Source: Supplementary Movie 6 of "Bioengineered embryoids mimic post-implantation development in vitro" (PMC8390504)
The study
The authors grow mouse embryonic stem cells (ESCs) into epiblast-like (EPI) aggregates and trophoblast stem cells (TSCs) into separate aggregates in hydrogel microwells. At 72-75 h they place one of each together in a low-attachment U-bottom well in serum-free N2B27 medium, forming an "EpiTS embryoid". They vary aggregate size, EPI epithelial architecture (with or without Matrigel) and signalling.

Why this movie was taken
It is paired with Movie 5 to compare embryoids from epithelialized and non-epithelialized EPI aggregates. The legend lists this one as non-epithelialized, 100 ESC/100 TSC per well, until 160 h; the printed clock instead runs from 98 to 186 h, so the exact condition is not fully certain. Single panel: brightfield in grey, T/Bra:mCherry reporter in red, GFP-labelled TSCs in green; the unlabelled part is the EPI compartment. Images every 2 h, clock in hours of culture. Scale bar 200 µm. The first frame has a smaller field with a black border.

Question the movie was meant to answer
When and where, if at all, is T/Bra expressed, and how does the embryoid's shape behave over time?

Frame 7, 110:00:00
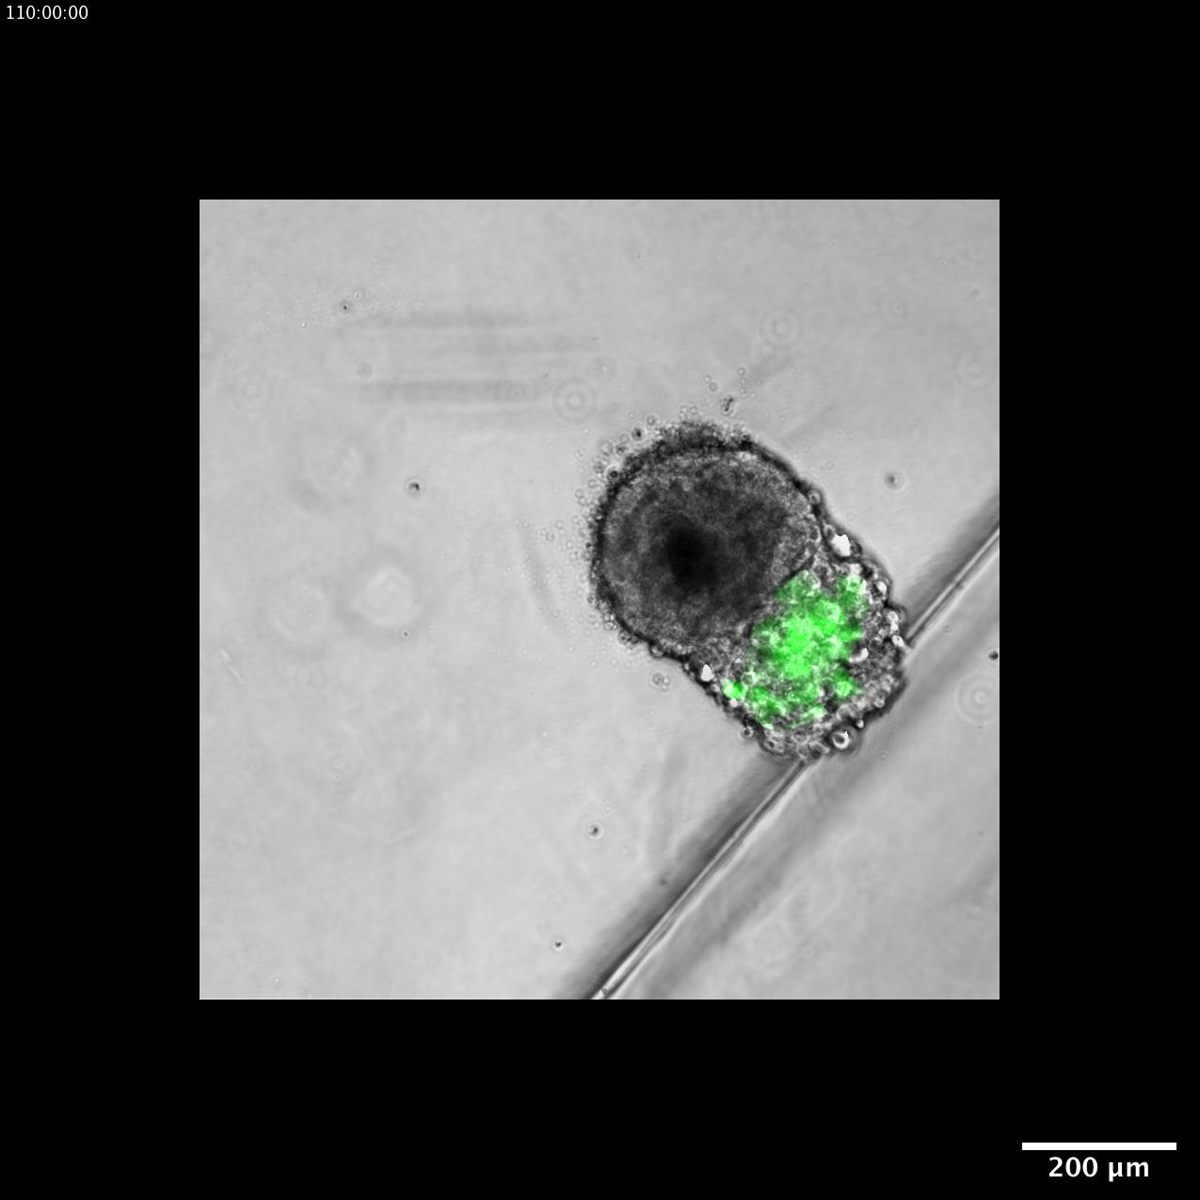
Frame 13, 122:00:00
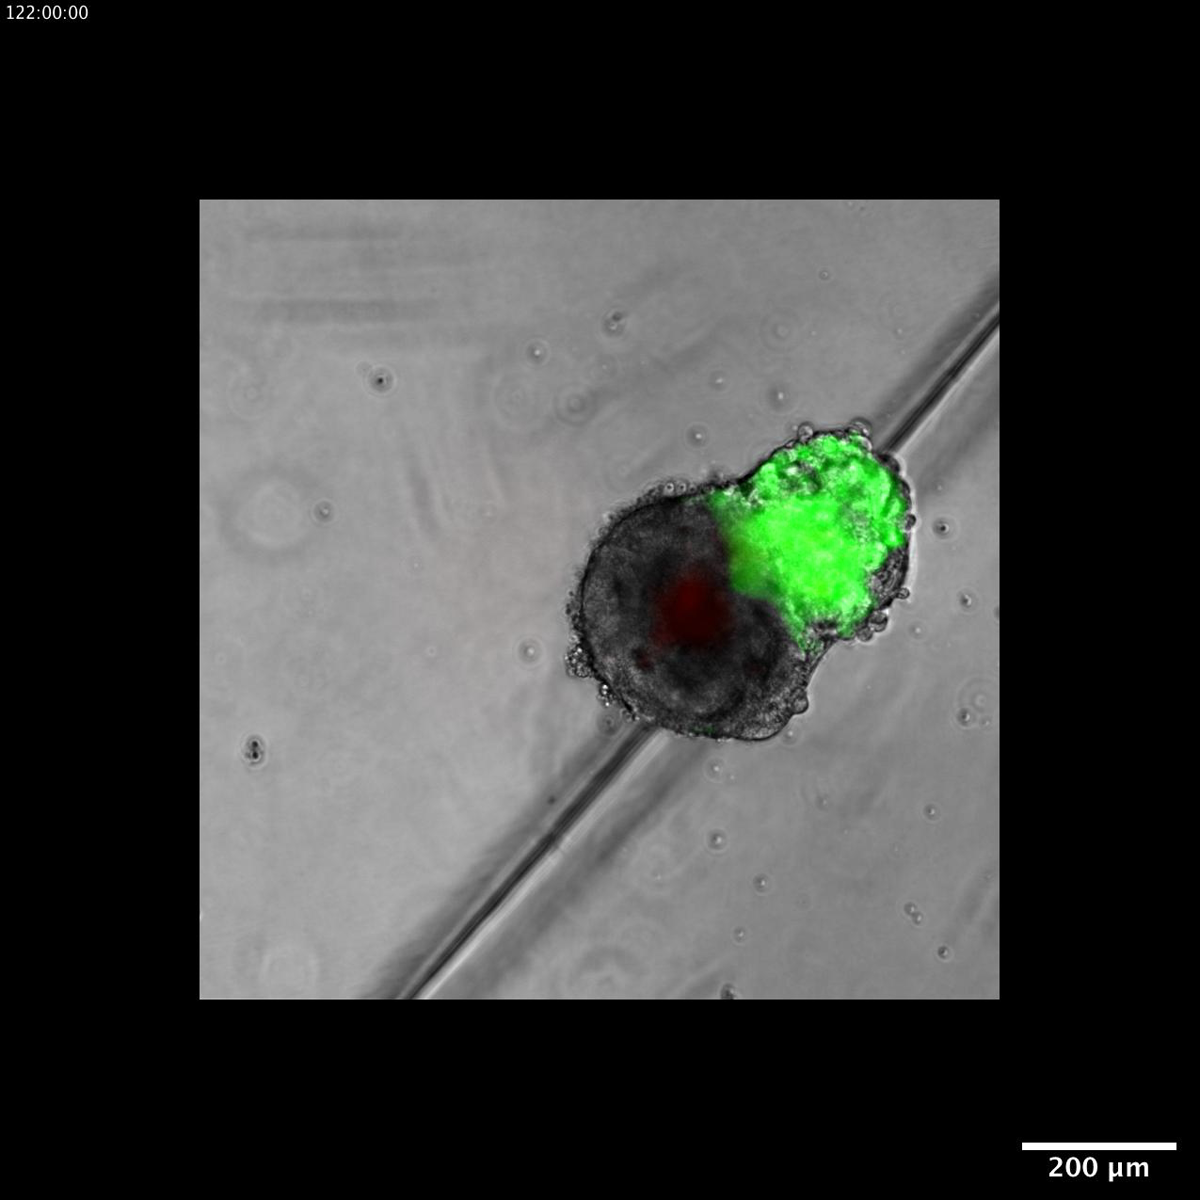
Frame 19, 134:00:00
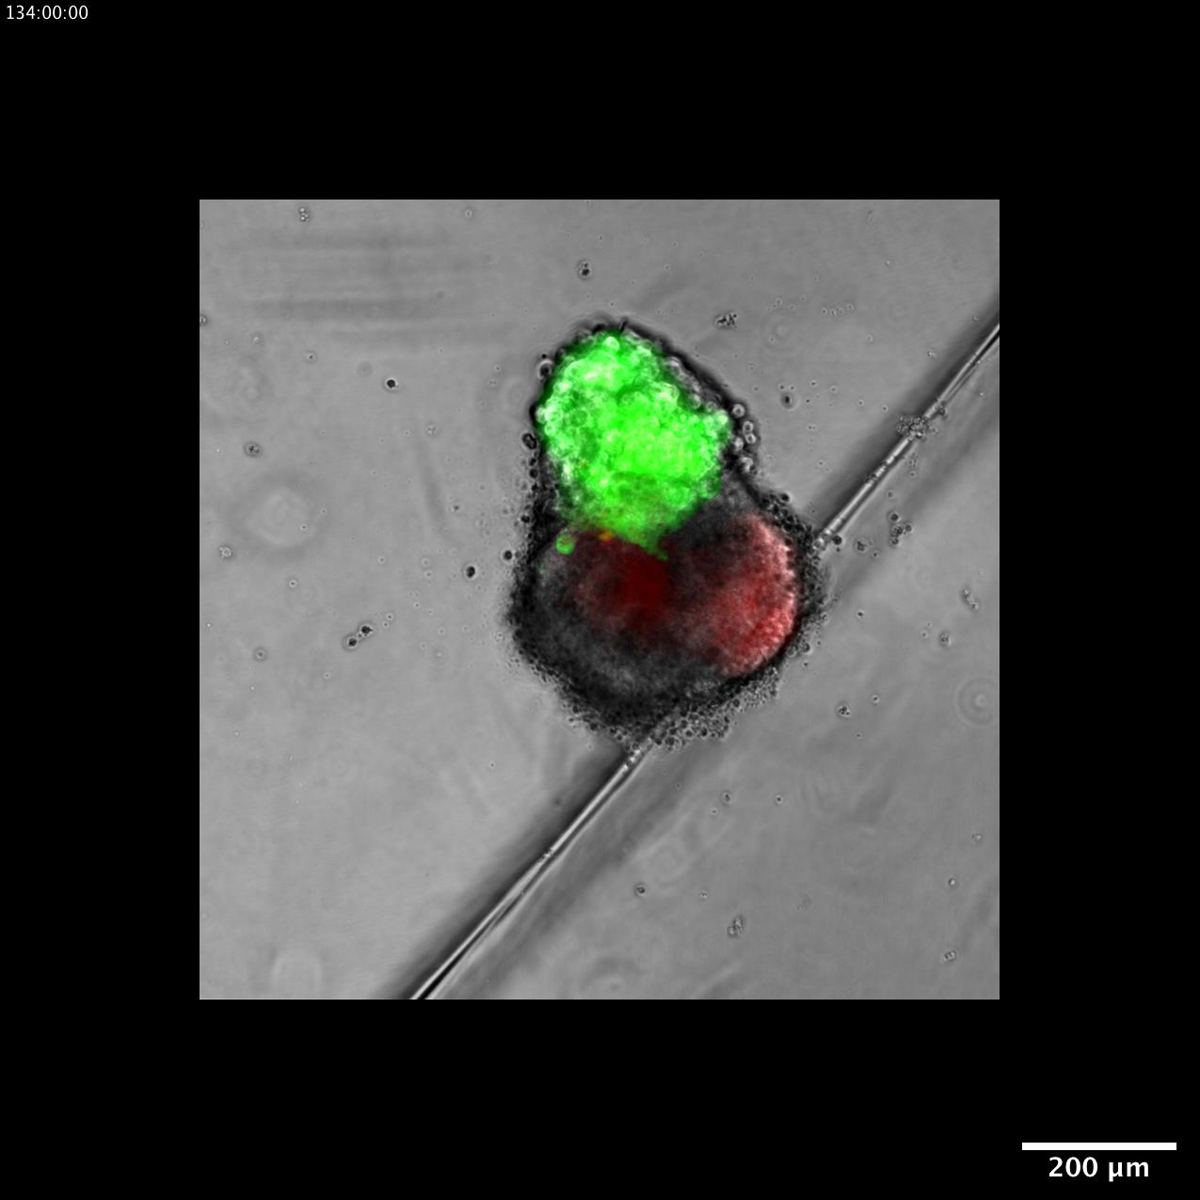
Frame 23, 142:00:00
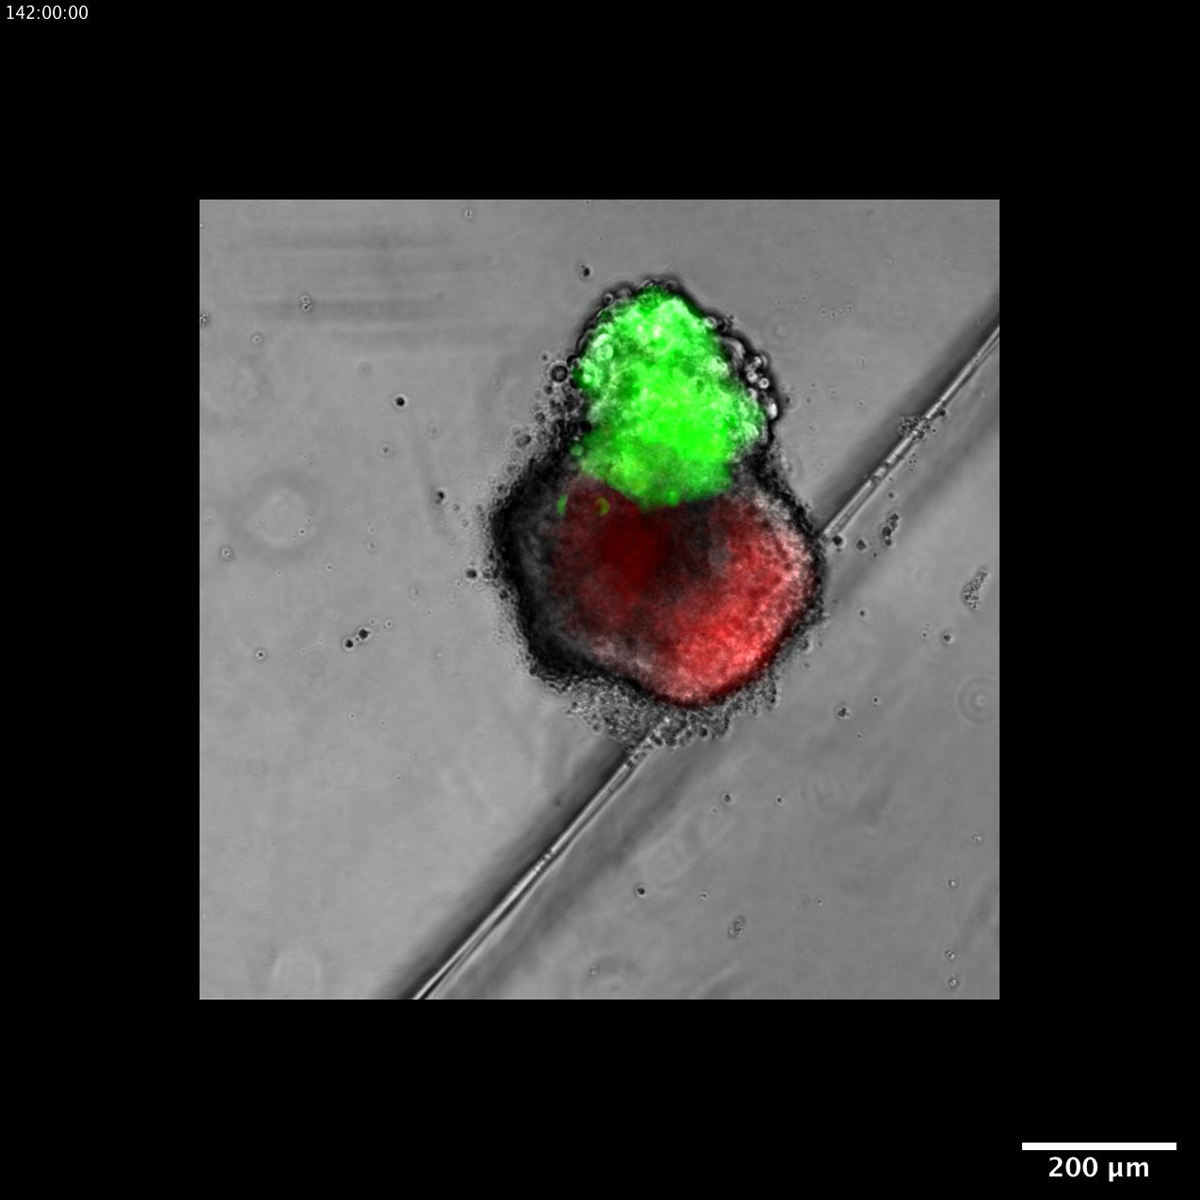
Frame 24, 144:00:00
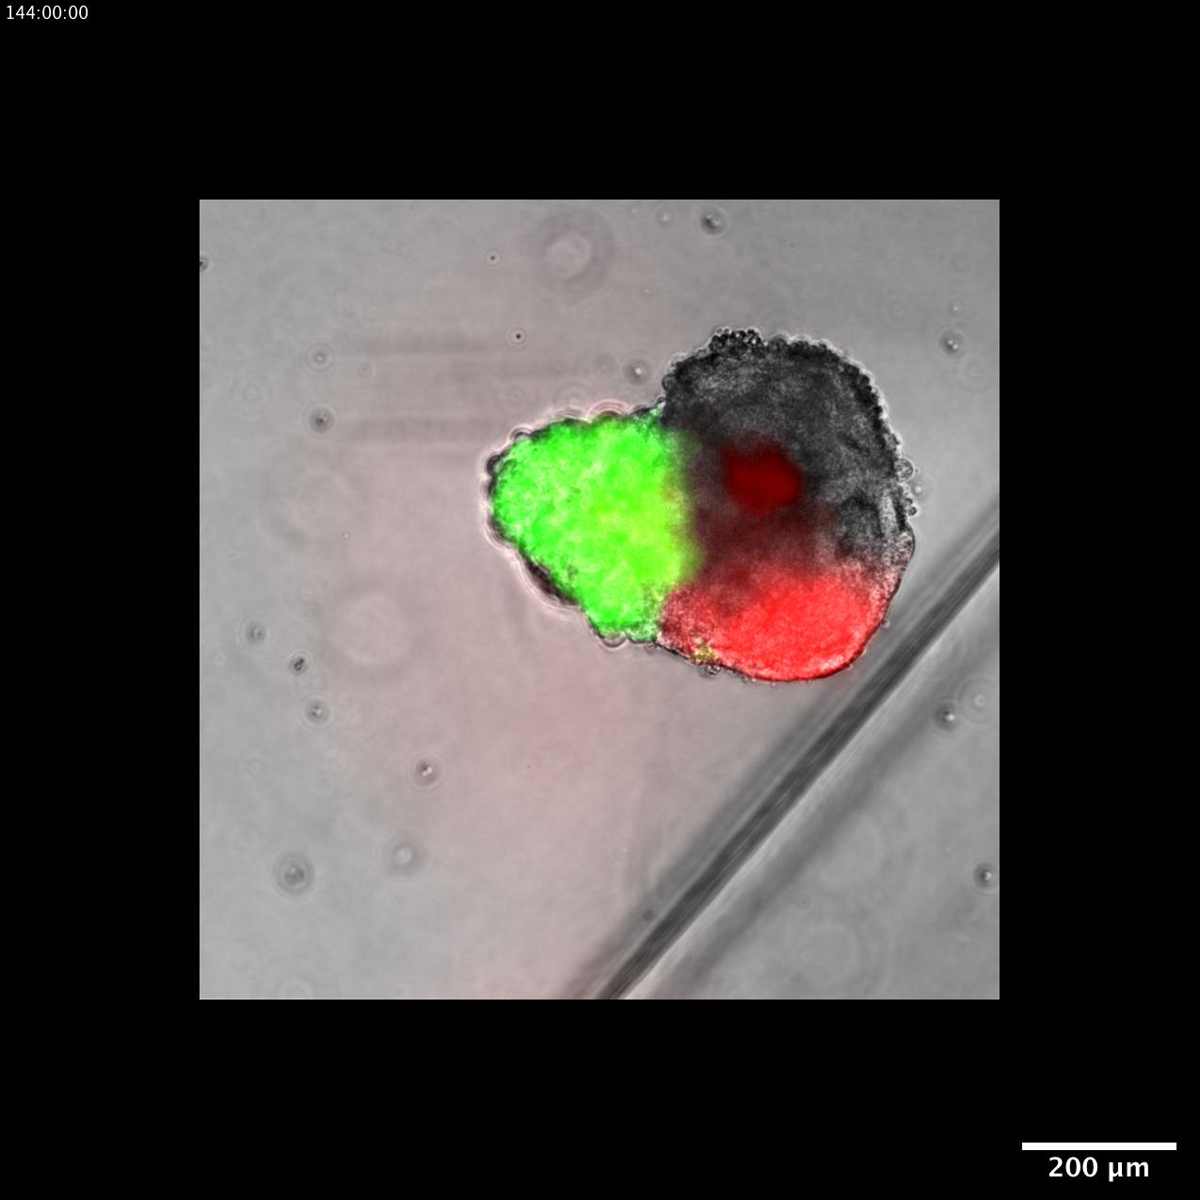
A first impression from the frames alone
A one-sided bulge with a smooth pale rim appears before T/Bra and seems to predict its side. Seen: from about 116-120 h one EPI shoulder bulges with a clear, smooth rim while the rest stays round. At 122 h the embryoid appears turned over, and the translucent bulge lies on the same hand as the T/Bra crescent that is clear by 128 h. Inference: local loosening, fluid accumulation, epithelial remodelling or faster growth may break symmetry before visible T/Bra. Mechanics or an earlier signal could then choose the side, rather than T/Bra driving the shape. mCherry maturation delay and the 122 h change of settings could hide earlier T/Bra, so the order is provisional.

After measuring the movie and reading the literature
Epiblast shoulder bulges before Brachyury becomes visible
In one mouse embryo-like structure a pale, swollen shoulder of the epiblast is seen hours before the Brachyury reporter lights up on such a shoulder, and in 3 of 4 such structures the wider shoulder became the Brachyury side, which is too few, and too close to a coin toss, to show prediction.

What could not be tested comes first. Before 122 h the red channel is effectively blank, so nothing shows that T/Bra was off while the shoulder swelled at 116-120 h. The embryoid moved at the 120 h medium change, and the link between the shoulder before and after rests on its having turned over. Whole-scene registration modestly favours that; interior landmarks do not decide it, and that test failed on a pair with no jump.

What is seen is narrower. One shoulder beside the trophoblast becomes pale and swollen, clearest at 120 h, its rim rising from 0.55 to 0.66 of background over 114-120 h while the other stays at 0.37-0.39. It was already paler at 102-104 h, and width differed by 25 px at 106 h with no steady trend, so 116 h is not the start of the asymmetry. At 122-124 h a pale shoulder has almost no red; red appears in that flank from 126 h and reaches 68 by 134 h.

In 3 of 4 testable embryoids the wider shoulder, before visible red in it, was the later T/Bra side. Movie 7 was wider there from 130 h, with a crescent at 140 h, but red inside the embryoid was already spreading that way. The embryoid in Movies 8 and 10 was wider there from 124 h, with red from 130-132 h, but not pale. Movie 4 did not fit: its widening came as red rose. With two sides to choose from, 3 of 4 or better happens by chance 31% of the time, scoring was not blind, and the width call depends on the axis. Movies 8 and 10 were identical in every frame compared, although their legends name different treatments.

The simplest reading is that the shoulder is an early face of the posterior domain. The paper reports loss of epithelium and laminin in the T/Bra domain at 120 h and Wnt activity restricted to the interface. One earlier signal could produce both shape and T/Bra. That mechanics picks the side is untested. In gastruloids T/Bra polarizes before the tip forms.

What remains new is only a possible order in EPI/TSC embryoids, for the few counted here. The movie also behaves like the epithelialized class rather than its label. Many embryoids at fixed settings, scored blind, with transcript-level T would decide.

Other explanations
(1) T/Bra is already on but hidden by display offset, reporter delay or depth. For: red blank before 122 h; in Movie 7 interior red precedes the crescent, and a thin crescent at 142 h becomes a large patch at 144 h after a turn, so much T/Bra can be out of view. Against: flank red 0-1 at 122-124 h under the later settings. Probability 0.25 as the full account; compatible with the best explanation.
(2) Geometry and optics: off-centre seating of the TSCs makes one shoulder wider, and debris darkens the other rim. For: A-B shifts by up to about 60 px for a 20-degree change of axis; debris in frames 8-12; paleness already at 102 h. Against: the double-contoured shoulder grows over 116-120 h without a turn. Probability 0.15. An off-centre seat could itself bias the T/Bra side; not tested.
(3) Chance match of two different shoulders across the jump. Probability 0.12.
(4) Mechanics chooses the side. Nothing separates it from an earlier signal. Probability 0.03.

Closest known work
Nearest opened: PMC8390504 (source) - same system; local epithelial and laminin loss in the T/Bra domain at one fixed time. Left as new: the live order, shoulder first and visible T/Bra later, in 3 of 4 embryoids by width and 2 of 4 by pale swelling. PMC9033300 (opened, passages): gastruloids; E-cadherin and T/Bra polarize before tip formation, the opposite order, though a tip is a larger shape change. PMC11607688 (opened, passages): T polarization with concurrent cadherin switch and cell movement; a discernible T domain tends to go with a slightly ovoid shape; no shape-first claim. PMC5702072 (opened, passages): T/Bra polarizes without extra-embryonic tissue, dependent on Nodal and Wnt. PMC6176930 (not opened, abstract opening only): geometrical confinement positions brachyury cells, a lead only.

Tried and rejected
Circle-fit residuals: unreliable with debris; Movie 4 frame 19 failed. Landmark test of the turn-over: worked on 11->12 but failed on 13->14. Flank shell from the inscribed dark circle (r 82-88 px against fitted R 136-155 px) lies too deep; its BF columns were not used. Half-width test: depends on axis and fluctuates in sign between neighbouring frames before the jump; used only as a rough side call. In Movie 4 the mask also took in background in frames 14-17. I first judged Movies 8/10 as showing nothing; the width measure changed that to same side but not pale. The tests that would settle it could not be run: blind scoring of many embryoids, a Wnt reporter with shape in one movie, transcript-level T. Movies 1-3 and 9 were not opened.

